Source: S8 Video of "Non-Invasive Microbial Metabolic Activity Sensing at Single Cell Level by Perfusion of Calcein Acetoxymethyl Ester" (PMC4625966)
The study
The authors grow wild-type Corynebacterium glutamicum ATCC 13032 as single-layer microcolonies in 1 µm high microfluidic chambers at 30 °C. The medium, containing the esterase substrate calcein acetoxymethyl ester (CAM), flows continuously and can be exchanged, so that single cells can be followed during nutrient or antibiotic stress.

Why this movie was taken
It belongs to the intermittent iron supply experiment. Cells were pre-grown in minimal medium with glucose, perfused with the same medium lacking iron (label "CGXII + 4 % GLC -iron"), then returned to iron-containing medium (label "CGXII + 4 % GLC") at about 15 h. Single close-up panel: phase contrast in grey, calcein fluorescence in blue/violet. Calcein forms inside cells when esterases cleave CAM; its level depends on both conversion and export. Red arrows mark cells chosen by the authors. Stated imaging interval 8 min; the printed clock reads 14.1 h in the first frame and 18.9 h in the last. Scale bar 2 µm.

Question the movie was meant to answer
How do the shape, growth and calcein signal of individual cells compare without iron and after iron is returned, and do all cells behave alike?

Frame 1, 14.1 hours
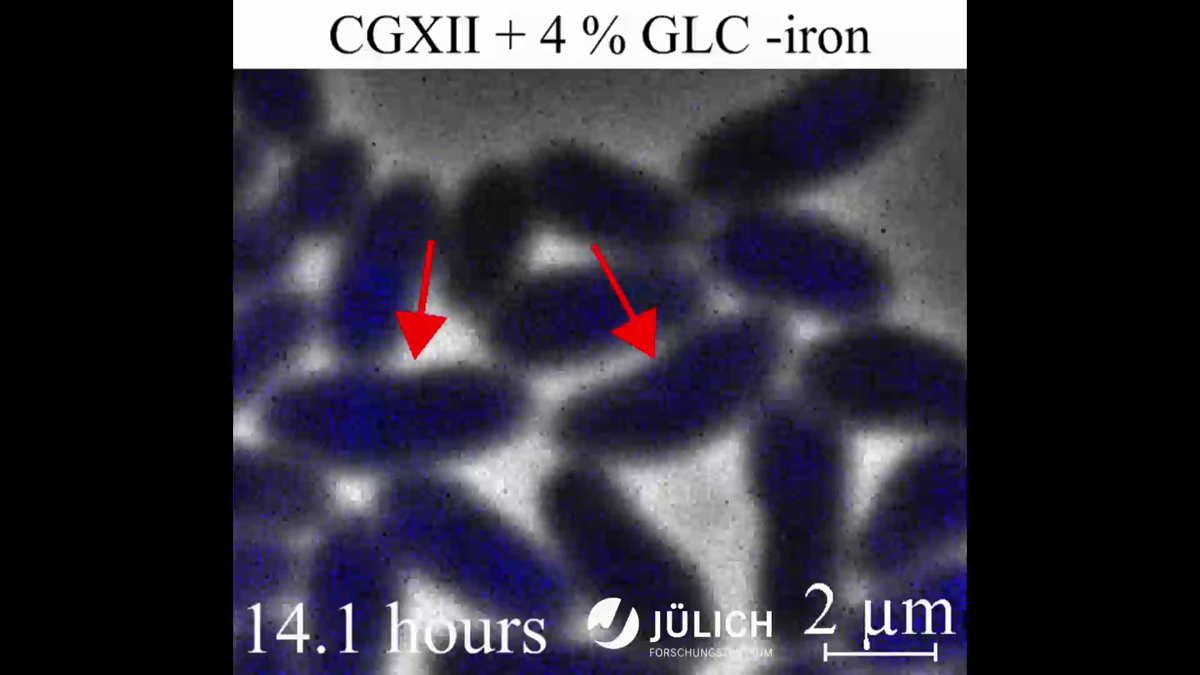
These are Corynebacterium glutamicum cells, Gram-positive rods held in a single layer under continuous medium flow. In other work, this species inserts new wall at its poles, guided by DivIVA, then builds a septum and separates with a sudden snap. Iron supports its respiratory cytochromes and iron-sulphur enzymes such as aconitase; when iron is scarce, the DtxR regulon raises uptake and RipA curbs the making of iron-rich proteins (PMC10128138). CAM enters the cells, esterases release fluorescent calcein, and export removes it, so brightness reports a balance rather than growth itself. Iron can also quench calcein (PMC5773836), which could complicate the comparison. The experiment asks whether starved cells resume growth when iron returns, and whether they do so together.

At 14.1 h the cells have lacked iron for about ten hours. They remain intact and phase-dark, with no obvious lysis, but are plump; the two arrowed cells are about 4.6 and 4.4 µm long, and neither shows a clear constriction. Calcein is weak yet uneven: the left arrowed cell is somewhat brighter than the right one, and a cell near the open edge holds almost none. The long cell at the open edge holds about three times more calcein in one half than in the other, so a closed septum probably already separates two compartments. Conversion and export therefore seem to differ even within one undivided outline. One frame cannot show whether growth has stopped or only slowed.

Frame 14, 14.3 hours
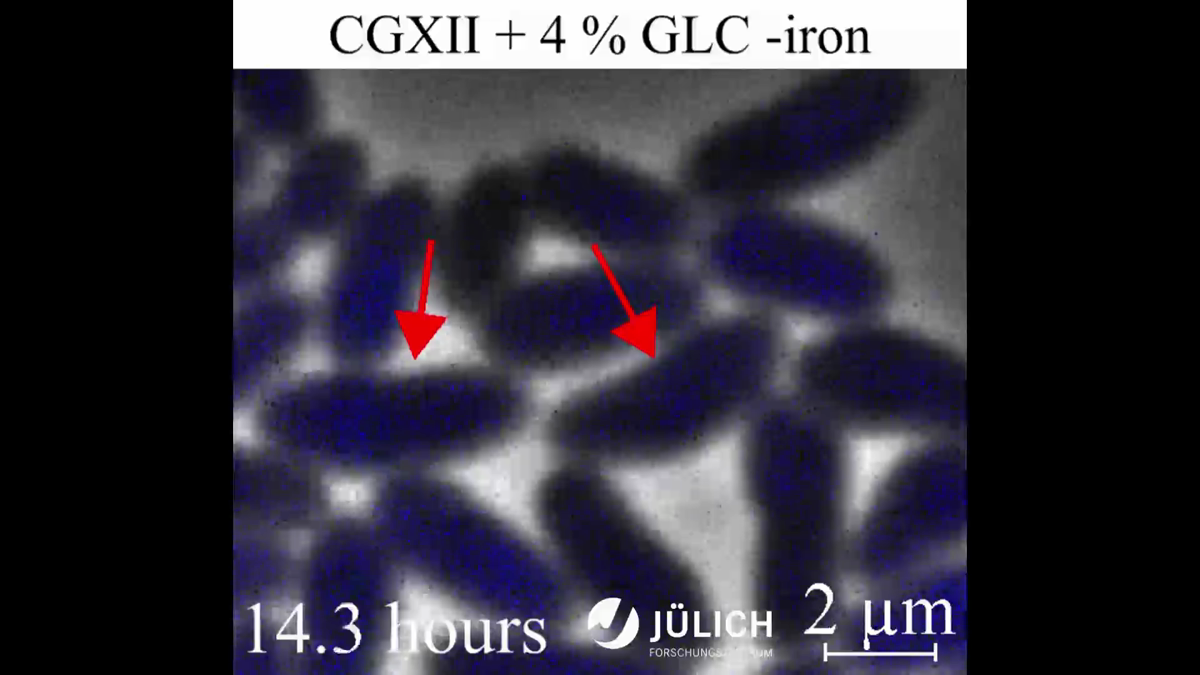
The iron-starved cells barely change over this one imaging step: neither arrowed cell measurably lengthens, constricts or divides, and their neighbours keep the same packing. In iron-replete glucose medium, this species typically doubles in one to two hours, so a 5 µm rod would gain roughly 0.2 to 0.4 µm in 8 minutes. No such consistent gain shows here, which favours very slow or arrested growth, although blurred cell edges and so short a step cannot exclude slow elongation.

The cells also keep their weak, unequal calcein. The slightly brighter patch in the left arrowed cell looks a little more even, but that is too close to the noise to count as a change in esterase activity or export. The persistent differences between neighbours suggest that each cell holds its own balance of conversion and export, probably reflecting different physiological states. Iron is still absent, so this serves as a baseline for the recovery.

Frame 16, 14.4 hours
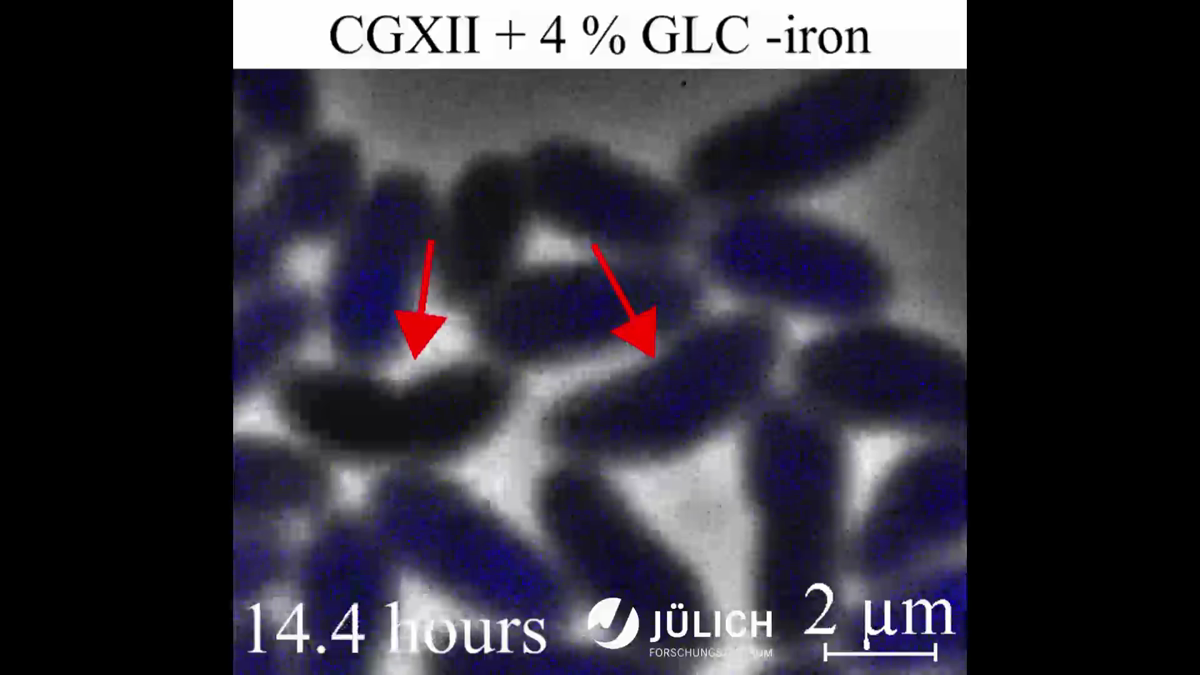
The left arrowed cell collapses within one imaging step: it bends into a shallow V, shortens from about 4.7 to 4.2 µm, slims by roughly a tenth and loses almost all its calcein, while the right arrowed cell and most neighbours barely change. Losing volume and dye together points to a failed membrane that lets out water and calcein, so that turgor falls. A burst of export could empty the dye but should not shrink the body.

Snapping division is the main alternative, because in this species the daughters separate by an abrupt mechanical fracture at the septum (PMC6705760). However, the notch lies on the inner side of the bend, whereas a snapping tear should open on the outer side while the daughters hinge on the other. No two daughters are outlined either, and sharing dye between them would not dim both halves together. A weak wall or unfinished septum near mid-cell could still explain why the cell folds there. Whether it is dead remains open: regrowth or renewed calcein would argue against death.

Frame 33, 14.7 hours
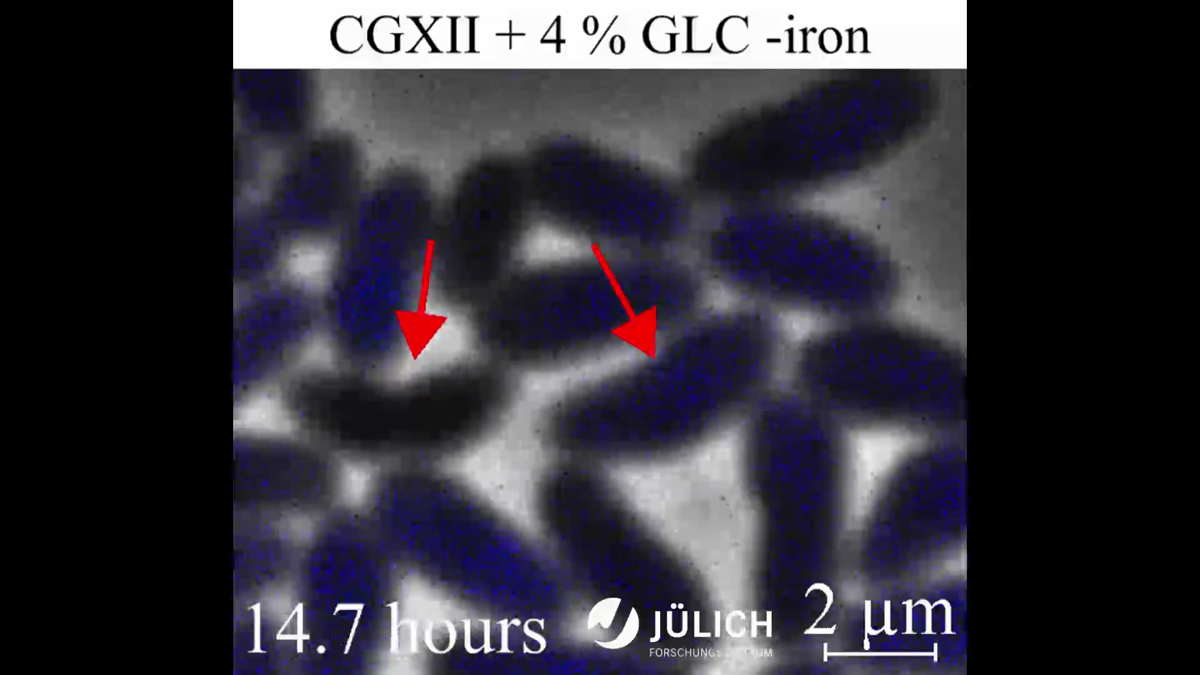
The left arrowed cell is probably dead or dying. After its abrupt bend it neither regrows nor refills with calcein over roughly 16 minutes, although its neighbours in the same flow stay labelled. CAM is still being supplied, so the cell either no longer converts it or, more likely, cannot hold the product behind a damaged membrane. Its body slims a little further and shortens by perhaps 0.3 µm, a slow shrinkage consistent with continued loss of turgor and cytoplasm. A lasting burst of export alone would not easily explain that.

The notch becomes shallower, and no two daughters hinge apart, so collapse at a weak mid-cell wall still fits better than division.

The right arrowed cell keeps its size, outline and weak calcein, so a slow or non-growing cell can remain intact without iron. Small shifts of neighbours are too slight to show growth over this interval.

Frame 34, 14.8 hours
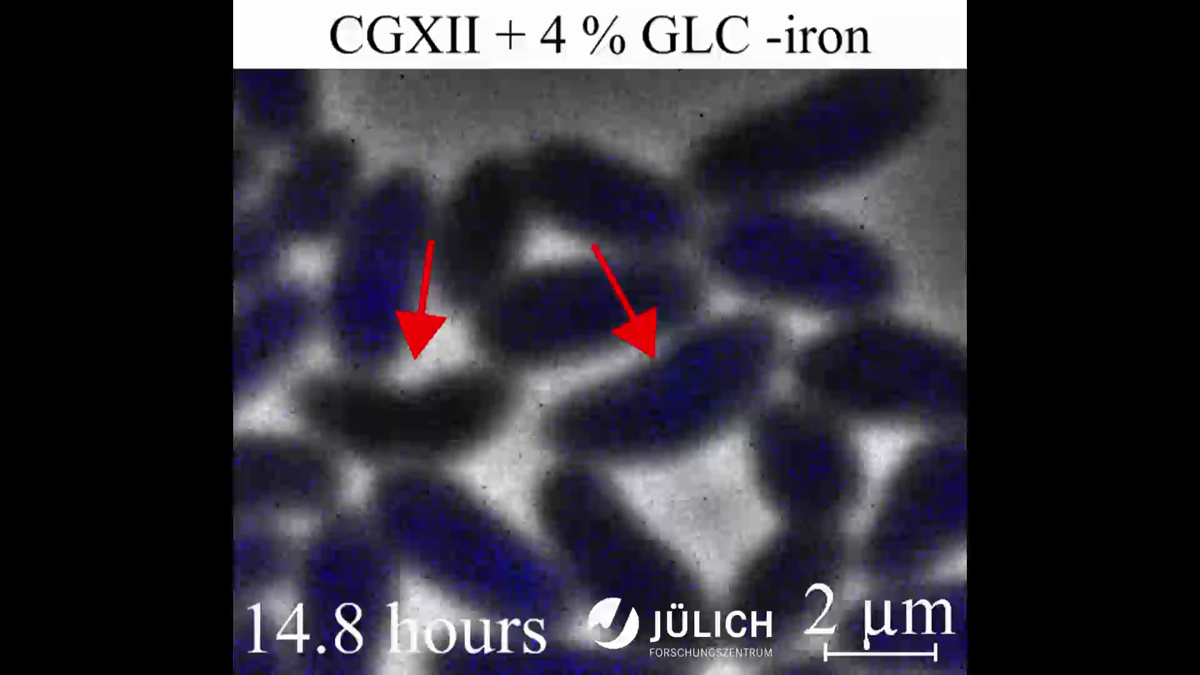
A neighbouring cell, just below the right arrowed one, divides while iron is still absent. In one imaging step its straight rod becomes two shorter segments, tilted against each other and joined at a narrow waist, with rounded new ends; the upper one is about 2 µm long. Only a faint kink marked the site before, so a septum had probably already formed, and wall stress then broke the outer layer to snap the daughters apart. Division could thus complete earlier growth; it does not show renewed elongation.

Both daughters keep weak calcein, though perhaps less than before, so snapping need not empty a cell of dye. That contrasts with the left arrowed cell, which stays dark and slim, and strengthens the case for membrane failure there.

The right arrowed cell keeps its shape, and its slight brightening is within noise.

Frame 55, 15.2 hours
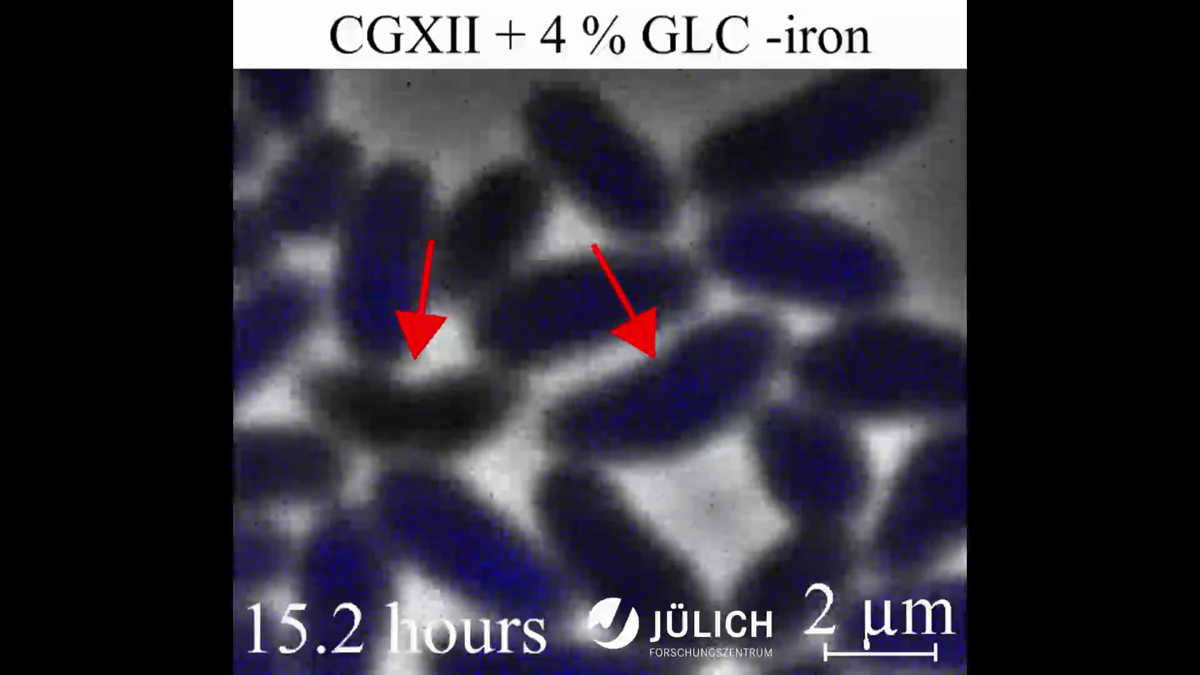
The colony rearranges while growth stays close to the limit of detection: between 14.9 and 15.1 h, two neighbours above the arrowed cells break their end-to-end contact. The calcein-labelled one swings its near end outward and the nearly calcein-free one tilts beneath it, opening a gap, and both then hold still. They had met at an angle like snapped sisters, so a last wall link may have given way. Simple adhesion is also possible, as is a push from altered flow during the medium exchange, due about now. If they are sisters, their unequal calcein shows that conversion, retention or viability can diverge after division.

Elongation has not wholly stopped. The labelled cell beneath the long one at the open edge has gained about 0.2 µm, or 5%, since 14.1 h, whereas the long cell has gained nothing. The wider colony likewise expands by only about 3% per hour, so iron-free growth is very slow and uneven rather than fully arrested.

The left arrowed cell stays dark, slim and bent for over 20 minutes more, strengthening the case for death, while the right one keeps its size and weak calcein. The recently divided pair keeps its calcein and separate outlines. The medium is still labelled iron-free, so nothing here can be credited to iron recovery.

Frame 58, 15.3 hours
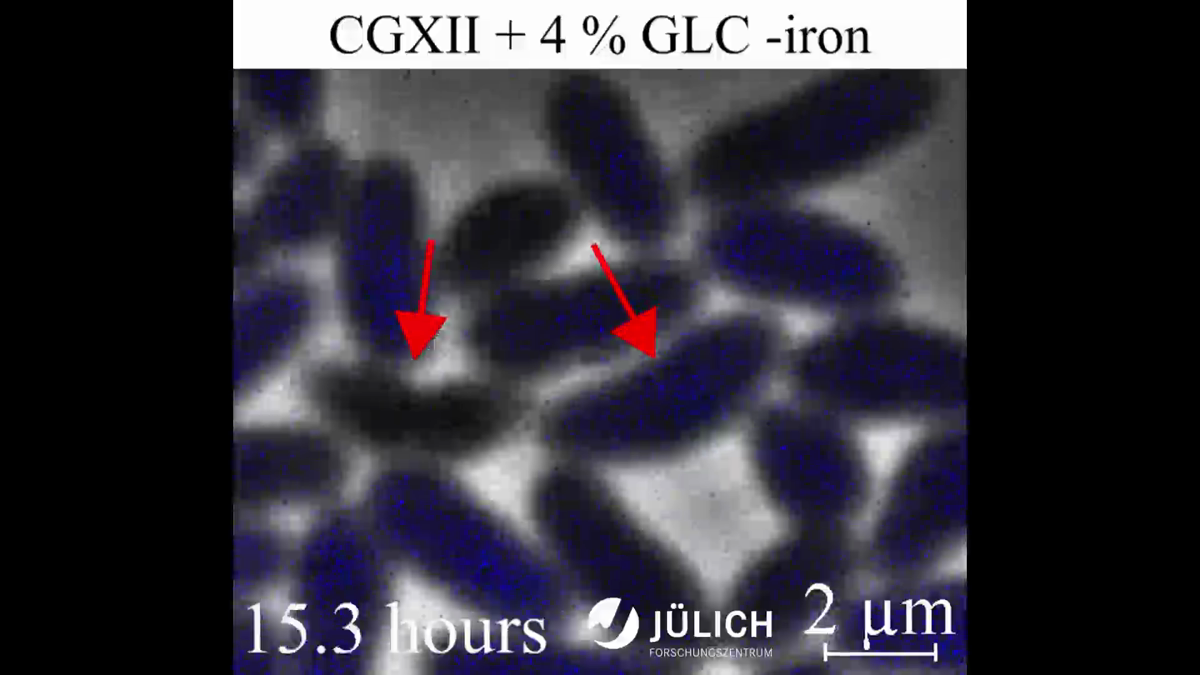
The cells at the colony's open edge reorient without clear growth. The nearly calcein-free cell above the left arrowed one turns by roughly 20°, and its calcein-labelled partner turns the same way. The upright neighbour shifts slightly the other way, opening space between them. Because both partners keep roughly their size, passive movement is more likely than pole elongation. The partners' pause noted earlier was only temporary, so one snap of a wall link no longer explains all their motion. Flow or neighbour contact may be moving loosely held cells, although the opposite turns argue against a uniform push.

The moved partners keep their contrast in calcein, so moving does not restore dye to the dark one. The left arrowed cell stays bent and nearly dye-free, with only a slightly sharper notch, consistent with a dead cell. The right arrowed cell stays intact and weakly labelled. The medium is still marked iron-free, and no growth response is visible.

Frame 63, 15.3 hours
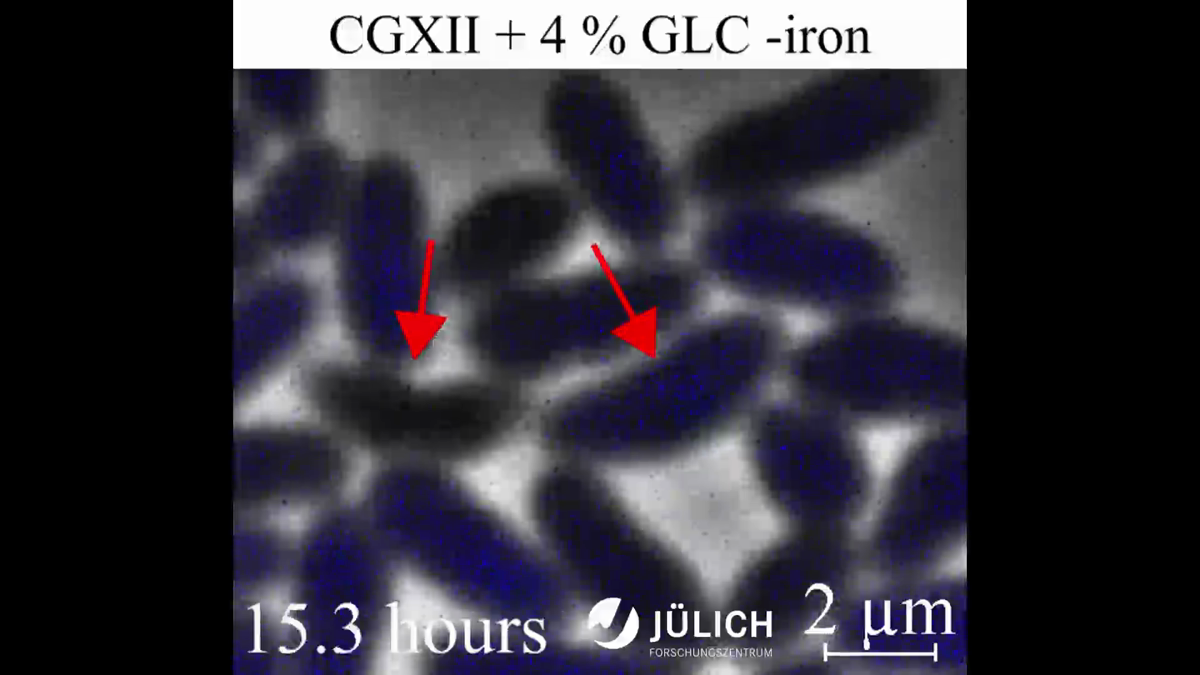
The colony shows no new growth, division, lysis or recovery here. The clock stays at 15.3 h, and steps of 8 minutes would change the printed tenth, so these views probably show the same time point or nearly so. The lack of elongation therefore adds no evidence of growth arrest.

The cells keep the states already described: the left arrowed cell remains slim, bent and nearly calcein-free, while the right one stays plump and weakly labelled. The slightly smoother calcein in some neighbours is no larger than image noise, so it does not signal a change in esterase activity or export. The reoriented cells at the open edge essentially hold their new positions.

The medium is still labelled iron-free, so these cells remain the reference for judging recovery. If iron is what limits growth, the intact cells should lengthen after its return, whereas the collapsed one should not.

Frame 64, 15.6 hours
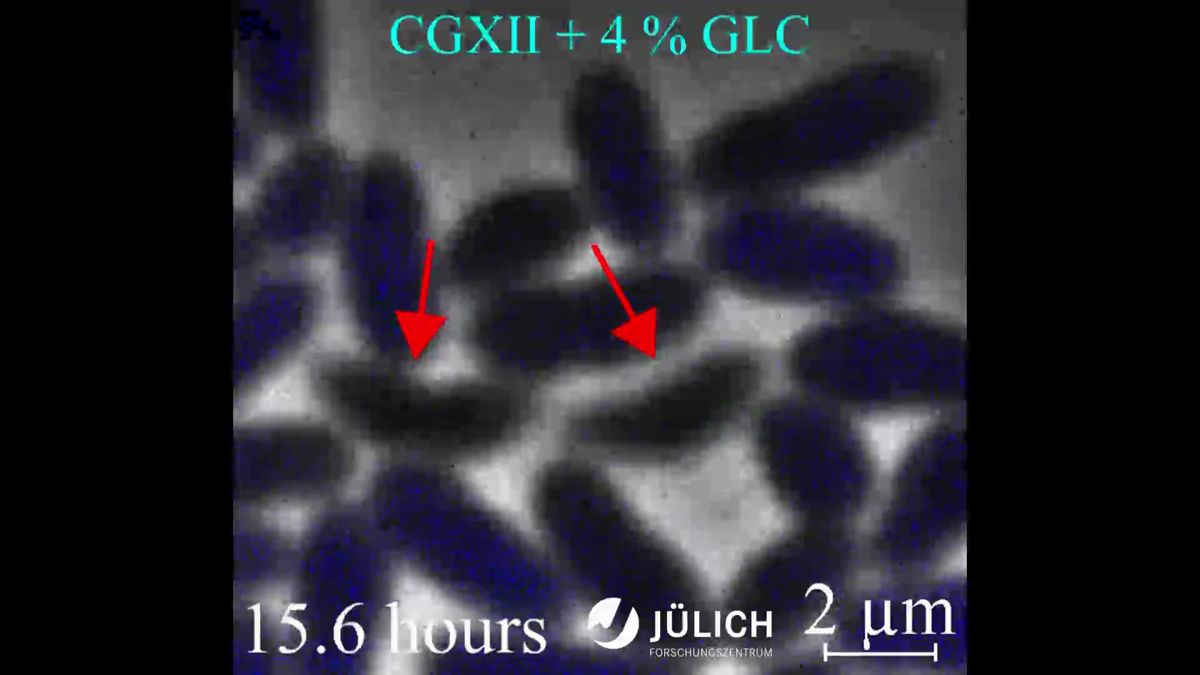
The right arrowed cell now collapses just as the left one did. Between 15.3 and 15.6 h it loses almost all its calcein, shortens from roughly 4.6 to 3.7 µm, slims by about a quarter and bends slightly, with no septum or separating daughters. Losing volume and dye together again points to membrane failure and loss of turgor, so it is probably dying. A repeat of the same sequence makes collapse, rather than division, the likelier fate of the left cell too.

The medium is now labelled iron-containing. Iron quenching calcein cannot explain the shrinkage, and the neighbours keep their size and, apart from a modest dimming in several, their dye in the same flow. The switch and the collapse fall in the same interval of about 16 minutes, so their order is unclear. Returning iron could drive damaging Fenton chemistry, but the left cell failed without it, so accumulated starvation damage is at least as likely.

Intact shape and retained calcein thus did not guarantee survival for this cell. The surviving neighbours show no clear growth in this interval.

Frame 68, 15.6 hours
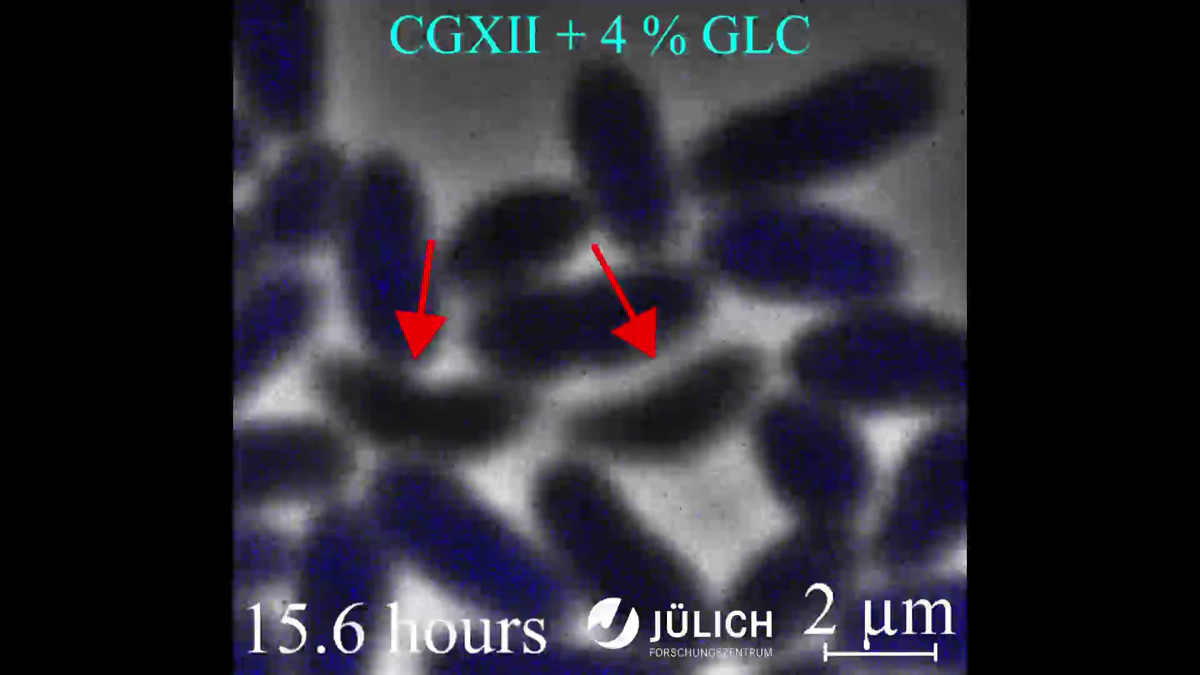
The colony shows no resolvable response to returned iron here. The clock stays at 15.6 h and the cells do not change, so these views show a single time point and cannot reveal how quickly the survivors react. Both arrowed cells remain slim, bent and almost free of calcein.

The neighbours, including the recently divided pair, keep their size and weak calcein, so near-total loss of dye is confined to particular cells rather than caused by a failing CAM supply. Slightly smoother calcein in several cells is within image noise and does not show higher esterase activity.

Because the right cell may have collapsed before iron reached it, the surviving neighbours are the real test of recovery.

